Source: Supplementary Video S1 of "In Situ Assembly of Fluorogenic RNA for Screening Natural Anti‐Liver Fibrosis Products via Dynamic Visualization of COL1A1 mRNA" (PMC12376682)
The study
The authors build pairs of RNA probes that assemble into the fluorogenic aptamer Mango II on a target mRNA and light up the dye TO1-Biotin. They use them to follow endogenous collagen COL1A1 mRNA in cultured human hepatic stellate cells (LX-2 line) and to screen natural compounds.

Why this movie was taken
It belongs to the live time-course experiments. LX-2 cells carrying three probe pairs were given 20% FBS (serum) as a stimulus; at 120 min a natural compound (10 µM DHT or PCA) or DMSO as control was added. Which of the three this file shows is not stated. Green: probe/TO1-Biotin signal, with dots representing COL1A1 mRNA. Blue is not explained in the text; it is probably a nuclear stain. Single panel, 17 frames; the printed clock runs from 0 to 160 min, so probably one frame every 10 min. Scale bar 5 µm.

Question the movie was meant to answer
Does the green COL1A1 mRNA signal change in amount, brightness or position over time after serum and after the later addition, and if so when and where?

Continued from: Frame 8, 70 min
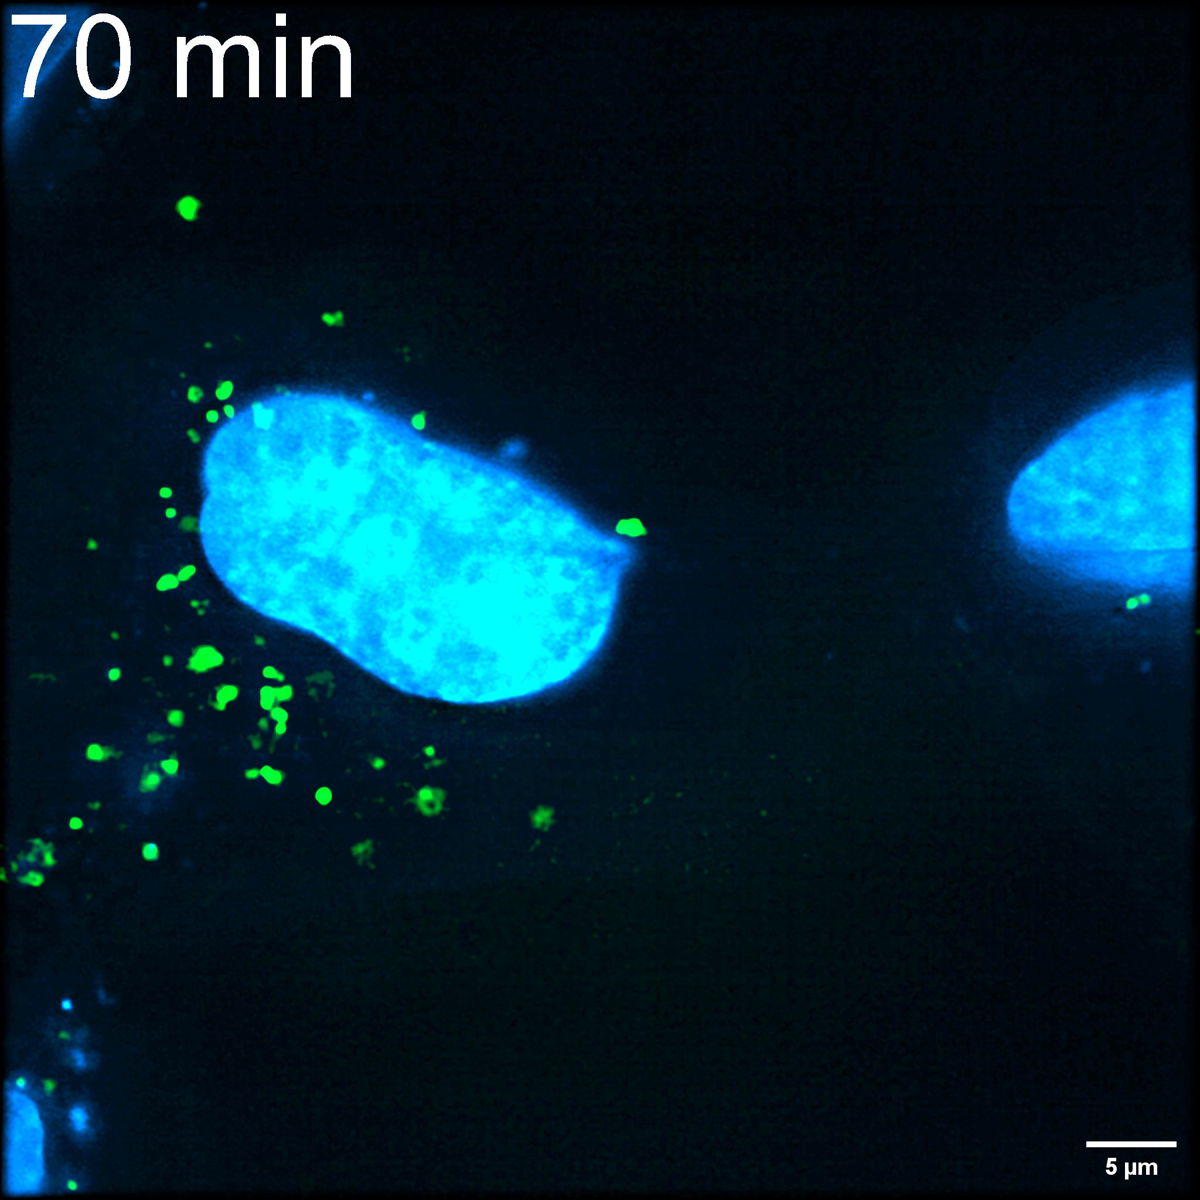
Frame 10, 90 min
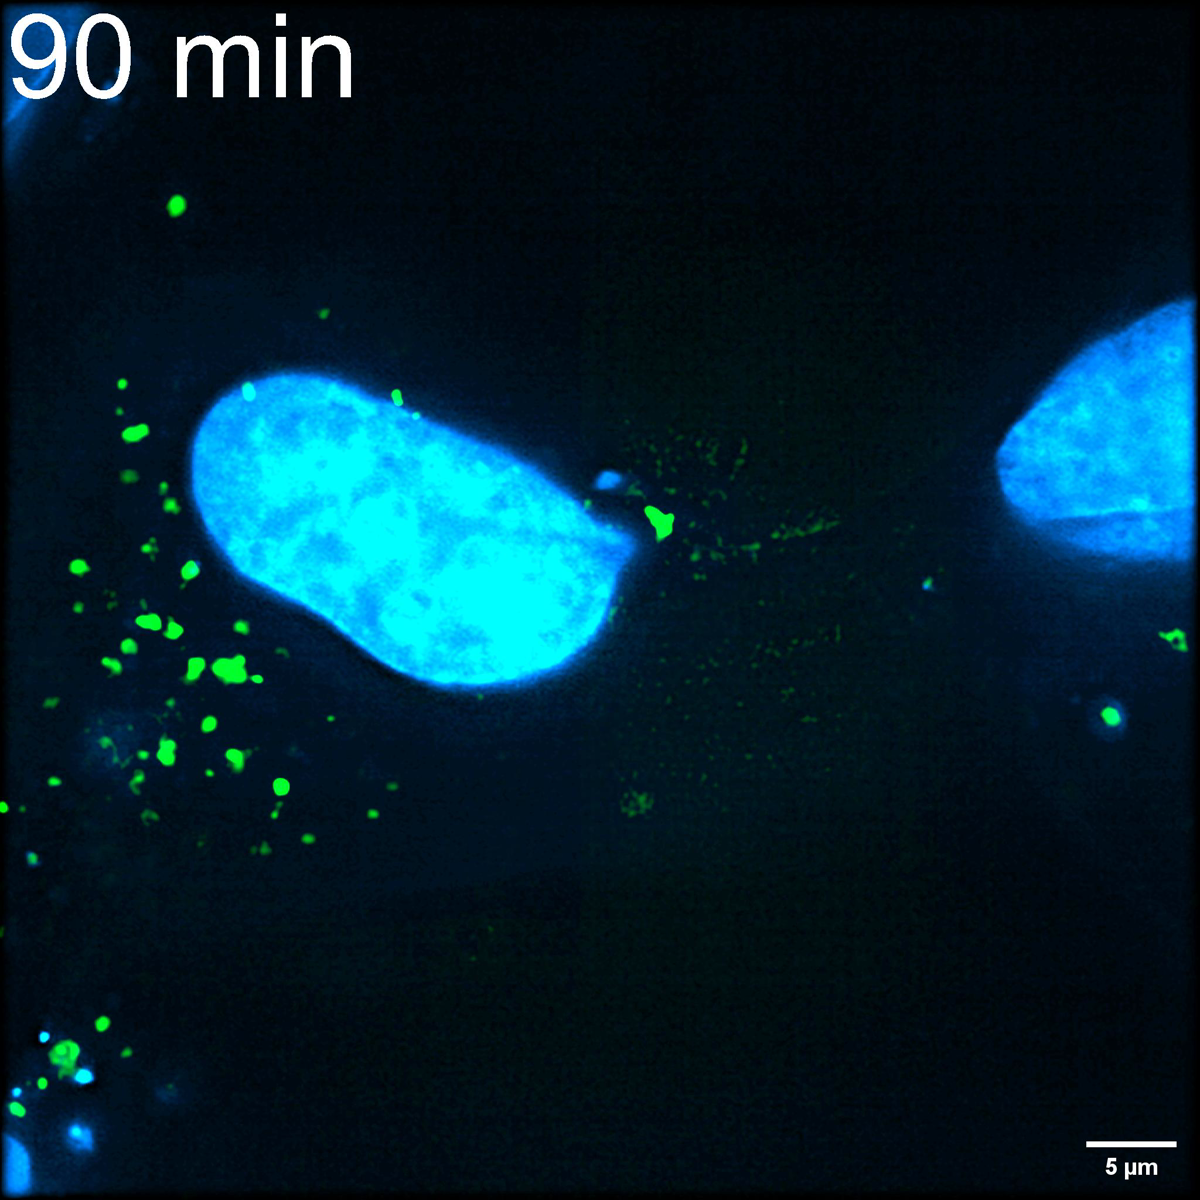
The central cell shifts its perinuclear COL1A1 signal outward and around the nucleus without increasing it. The chain below the concavity has compacted into a coarser cluster and, with its neighbours, moved about 2-3 µm away while the nucleus shifted only about 1 µm; the centre of the field slides from the long flank toward one nuclear end. A coherent move fits organelle-bound clusters on a membrane or microtubule system that can slide past the nucleus.

The small stained body is not fixed to the nucleus: it slid about 5 µm along the nuclear flank to its tip, and the tip punctum moved outward. A motile vesicle or a micronucleus now fits better than a bleb.

The previously bare neighbour now has an irregular cluster and a punctum haloed by the presumed nuclear stain, which brightened in place. The timing would allow serum-induced mRNA, but the halo favours probe in an endolysosome, and focus could contribute. Its nucleus moves about 3 µm, and the crease persists, so the lamina has not relaxed.

Fine speckles between the cells could suggest dispersed mRNAs, but their grid-like patterning suggests image processing.

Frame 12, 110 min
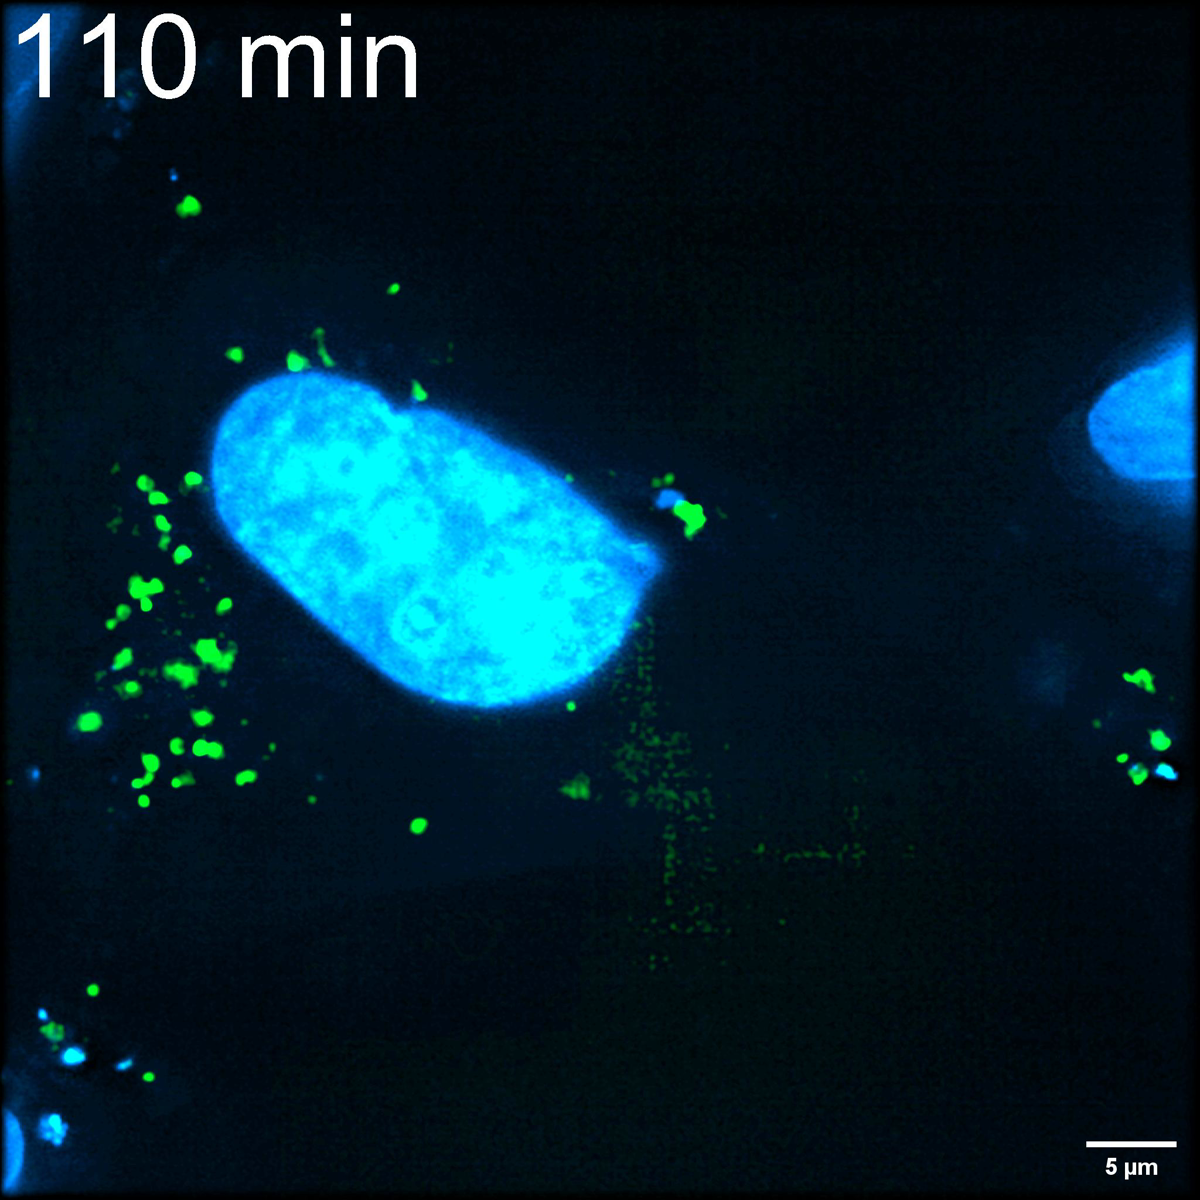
The central cell gathers its COL1A1 signal into fewer, bulkier clusters beside one end of its nucleus. The flank puncta fall from about 30 to 24 while the area they cover rises by about a third from its low at 90 min, so clusters merge, take on more probe or come into focus; late serum-induced mRNA is possible, though the area stays below its 40-minute value. The field is not drawn inward: its puncta remain about 7-8 µm from the nucleus on average, as organelle-bound cargo keeps sliding around it. The nuclear flank loses its concavity by 100 min and stays straight, while a notch deepens on the opposite side, so the forces on the nucleus have probably shifted. Several puncta now sit near that notch; transport or focus could explain them.

The small stained body leaves the nuclear tip and meets the large cluster beyond it in the last ten minutes. This favours a motile vesicle over a micronucleus, although the contact may only be overlap.

The neighbour's nucleus retreats about 5 µm, and the part beyond its crease blurs, suggesting tilt or a height change. Its puncta rise from two to about five: compatible with serum-induced mRNA, but entry into view, cluster splitting or focus could do the same, and a stained body beside them keeps endolysosomal probe plausible. No compound has yet been added.

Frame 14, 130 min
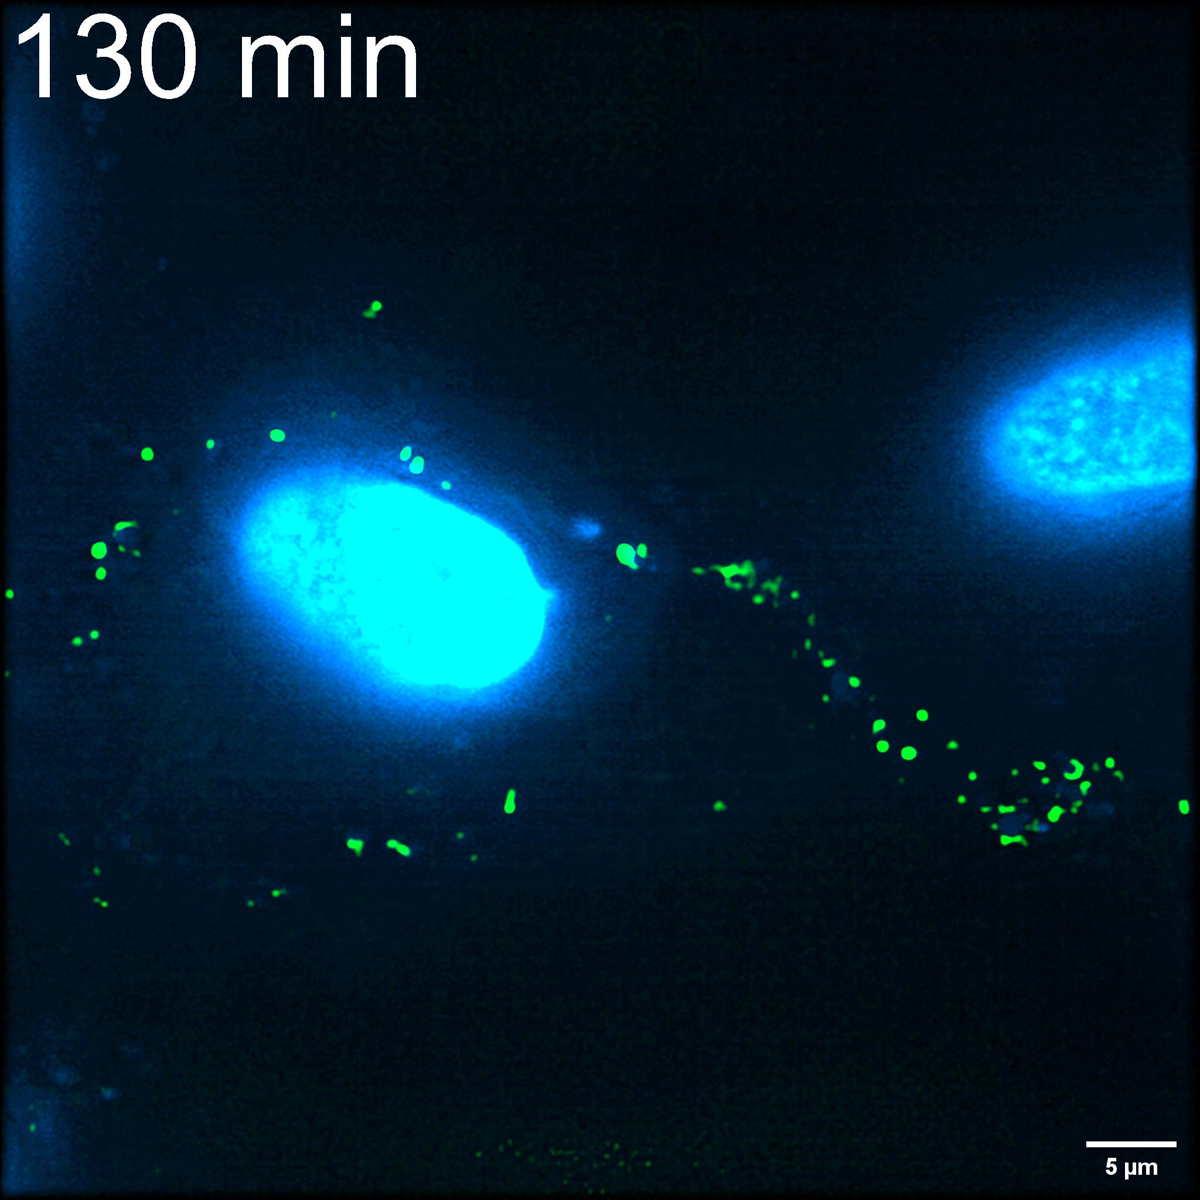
The central cell's COL1A1 field first spreads, then seems to collapse, but the collapse can't be read as mRNA loss. At 120 min, about 34 puncta lie along its usual flank, up from 24, and the area they cover edges up again: a modest gain since 90 min, compatible with serum induction or refocusing.

By 130 min, ten minutes after the compound or DMSO, only about 11 smaller puncta remain there. Meanwhile, a trail of puncta runs beyond the opposite nuclear tip to a group about 30 µm away. The neighbour's nucleus, the central nuclear tip and the stained body near it shift about 5-6 µm together, so the field moved, but that would carry less than a fifth of the flank signal out of view. Both nuclei also blur, and the central one looks about a fifth to a quarter shorter and loses its notch. A different optical plane after handling is therefore the likeliest cause of the drop, though cell rounding could contribute.

The trail probably lies in a thin process, newly in focus; transport cannot be excluded. Its far group sits where the neighbour's shifted puncta would be, so some may be that cell's. Crescent-shaped signals there again suggest vesicles.

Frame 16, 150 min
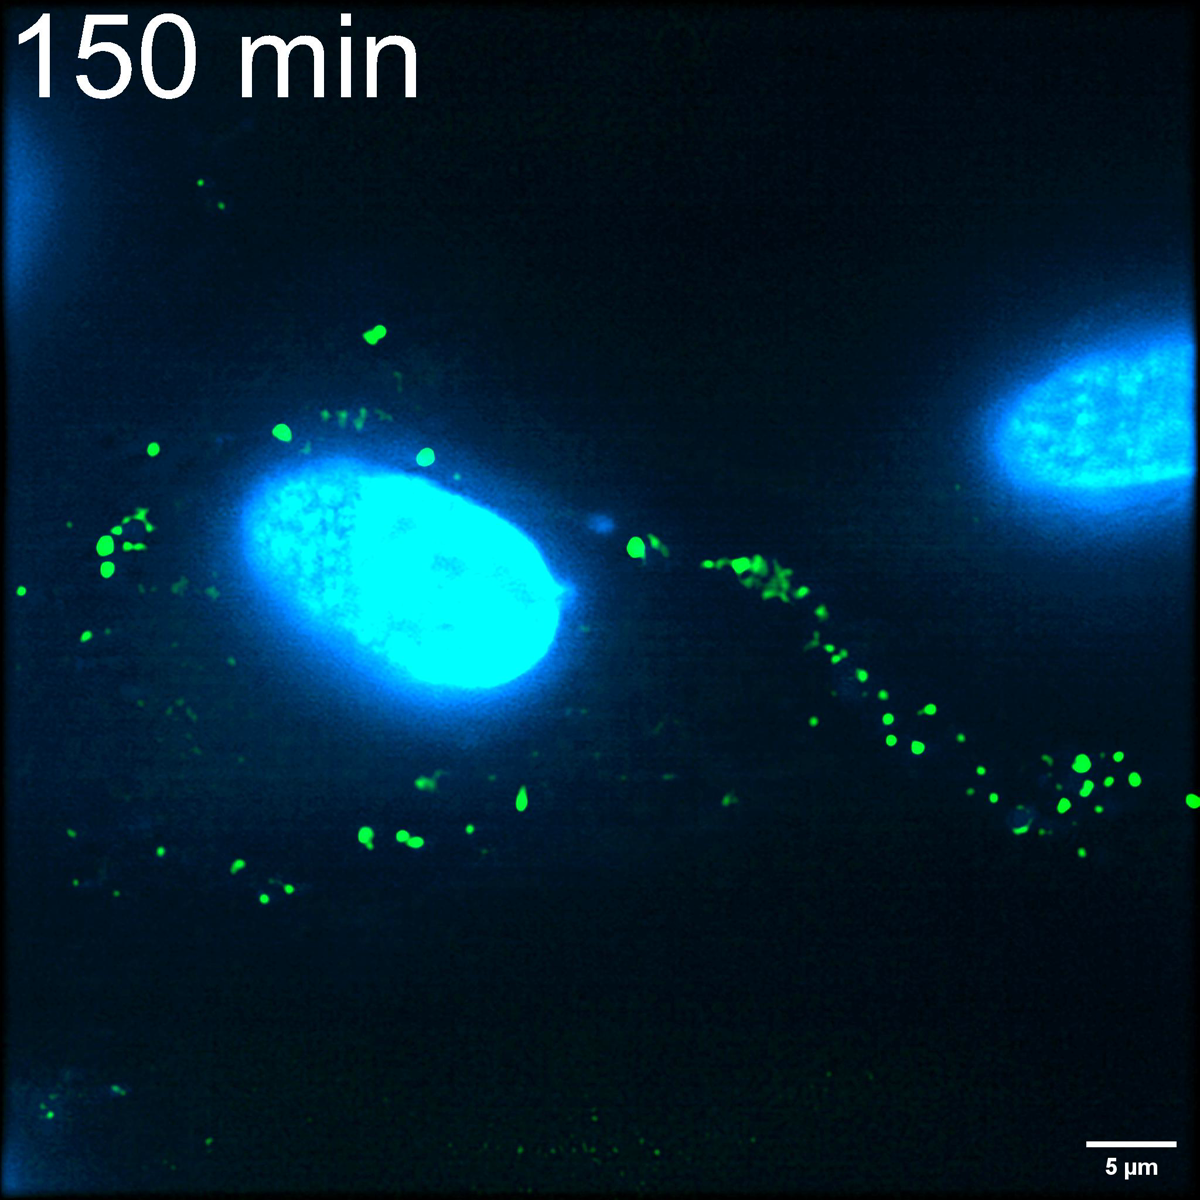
The central cell keeps, and somewhat extends, its COL1A1 signal during the second and third ten minutes after the compound or DMSO, so there is no sign yet of a falling mRNA pool. The coarse clusters around its nucleus persist, and fine, faint puncta appear on several sides by 140 min and increase by 150 min. New transcript is possible, but the puncta are dim and the nuclear texture sharpens slightly over the same period, so refocusing is at least as likely.

Both cells have almost stopped rearranging. Each nucleus moves about half a µm or less, where the neighbour's was travelling several µm earlier, and most puncta keep their relative places to within 0.2 µm. The trail shares this stillness, shifting only about 0.5 µm with everything else. It is not a passing wave of transport, but its fixed order need not mean special docking. Cooling or stress after handling, light damage, or an effect of the addition could quiet motility; a plane near the substrate could also select less mobile cargo.

Two bodies beside the nucleus are replaced by one, perhaps by fusion or overlap. A crescent in the far group now looks filled and round, but it is saturated, so this need not be a vesicle closing. Fewer puncta in that far group do not by themselves mean degraded mRNA.

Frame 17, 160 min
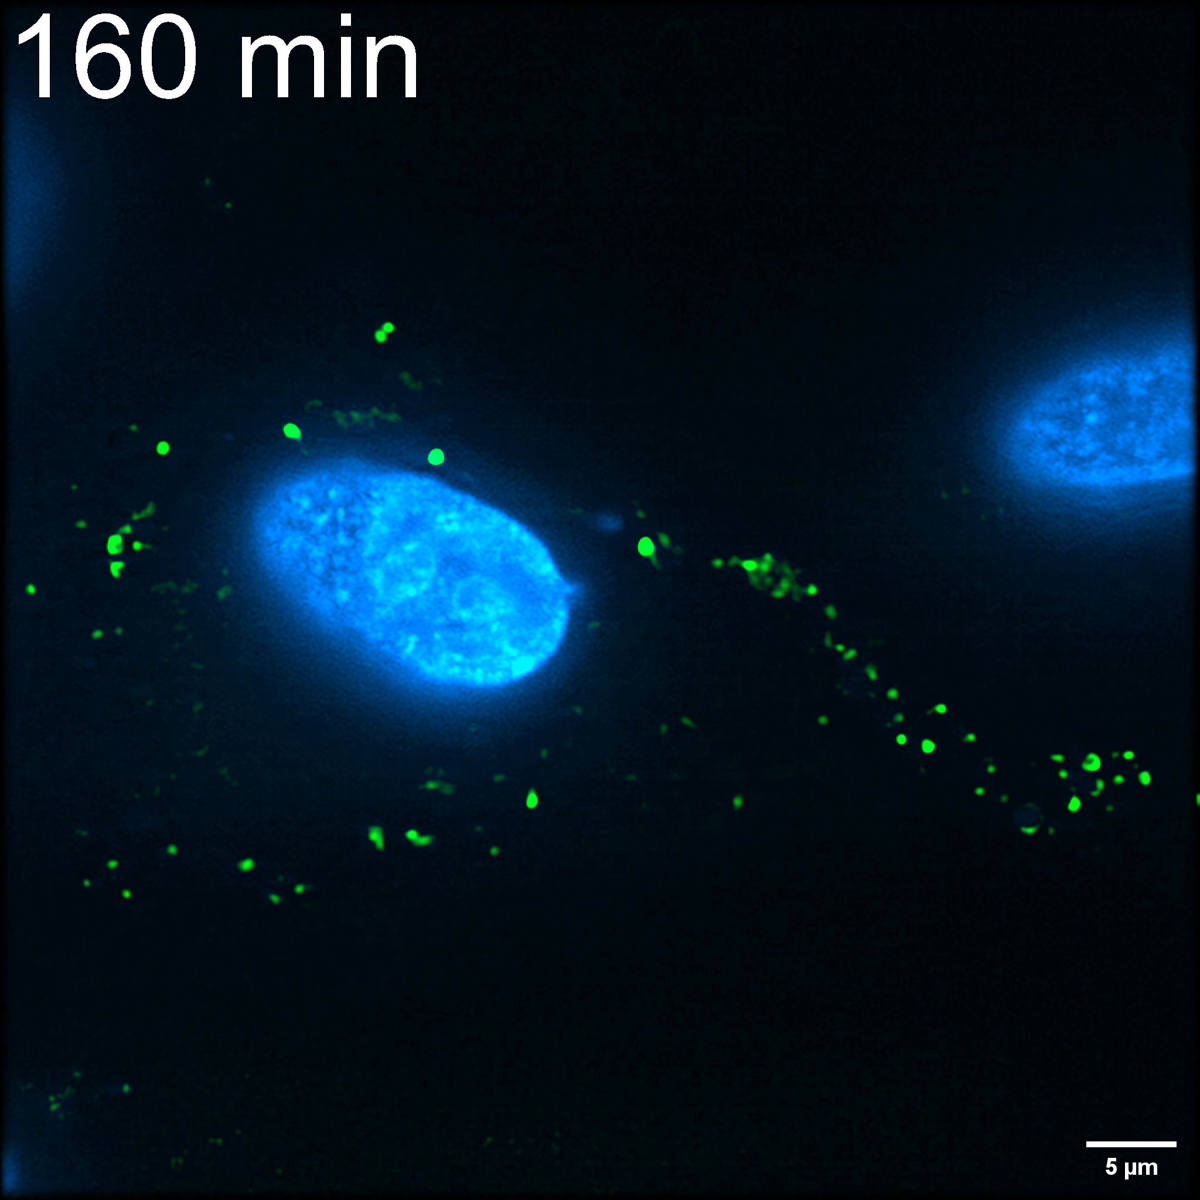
The central cell ends with its COL1A1 pattern largely intact 40 minutes after the compound or DMSO. The perinuclear clusters and the trail persist, shifting together by about 0.6 µm, probably drift, with almost no rearrangement among them. Their signal dims by about 40%, but this is not a selective mRNA loss, because the nuclear stain and the background fall by nearly as much in the same step. Such a uniform drop points to reduced exposure or display scaling. In stellate cells, activation lengthens the half-life of collagen mRNA from about 1.5 h to more than 24 h [PMC3416765], so if these cells are activated, even blocked transcription might barely show by now. One cell cannot distinguish DMSO from a slow or inactive compound.

The dimmer stain again shows rounded, rimmed areas inside the central nucleus, probably nucleoli bordered by chromatin, so it still looks like an intact interphase nucleus.

The large body in the far group shows a dim centre and a bright rim, and a cluster beside the nucleus looks hollow. Signal at vesicle rims fits this, so some puncta may be endolysosomal probe rather than cytosolic mRNA.

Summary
LX-2 stellate cells transcribe COL1A1 in the nucleus and normally translate it at the rough ER; the assembled probes report accessible mRNA, not collagen. At 0 min the central cell held about 25 puncta along one nuclear flank, most near 0.8 µm across and so probably clusters rather than single mRNAs. The labelled area along that flank doubled by 20-40 min, while the image's black level also dropped. It fell by about a third by 60 min, did not recover at 70 min, reached a low at 90 min and rose by nearly half to 120 min. Coarse clusters often moved together, as if held on organelles, and the field slid from the long flank toward one nuclear end. The nuclei moved and changed shape, probably under cytoskeletal forces. Between 120 and 130 min, across the addition, the flank signal dropped, the nuclei blurred and a trail of puncta appeared, probably in a thin process newly in focus. After that, nuclei and puncta almost stopped moving. Fine puncta increased by 150 min; at 160 min puncta, stain and background all dimmed together, and the pattern remained. Some bodies looked ring-like, so part of the signal may be probe in vesicles.

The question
Partly. Position clearly changes: the signal is one-sided along the nuclear flank at first, shifts toward one nuclear end by 120 min, and is more scattered with a long trail from 130 min. Amount in the imaged plane also changes: the flank area goes from about 16 µm² at 0 min to 32 at 20-40 min, 17 at 90 min and 25 at 120 min. The rise after 90 min suits serum induction, but the early rise is partly a display change, and focus could affect all of these. Brightness is not answered, because most puncta are saturated. The drop to 4 µm² at 130 min coincides with the addition but also with a probable focus change; the field shift explains less than a fifth of it. Within the new plane the signal does not fall selectively by 160 min. With one main cell and an unnamed treatment, this movie cannot show whether DHT or PCA acted.

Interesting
1. Some puncta look like rings or crescents (70, 130 and 160 min), and some share the presumed nuclear stain. Probe on endolysosomal membranes could explain this; I am moderately confident. Test with LysoTracker or LAMP1, scrambled probes, and single-molecule FISH in the same cells.

2. The trail keeps its order from 130 to 160 min, but so do the perinuclear puncta. It could be cargo in a process, even mRNA positioned for local translation; a process is likely, local translation a guess. Test with a membrane marker and z-stacks for cell ownership, faster imaging, nocodazole, and labelling of ribosomes and nascent collagen.

3. After 130 min most puncta hold their relative places to within 0.2 µm per frame and both nuclei nearly stand still, whereas the neighbour's had travelled several µm per frame at times. The central nucleus also looks a fifth to a quarter shorter. A new optical plane could explain the shape and the less mobile puncta but not easily the halted nuclei; cooling or stress from handling, light damage, altered contractility or the treatment could. My confidence in the cause is low. Test with 3D nuclear volume, actin imaging and a viability dye across a DMSO addition, a compound addition and no addition.

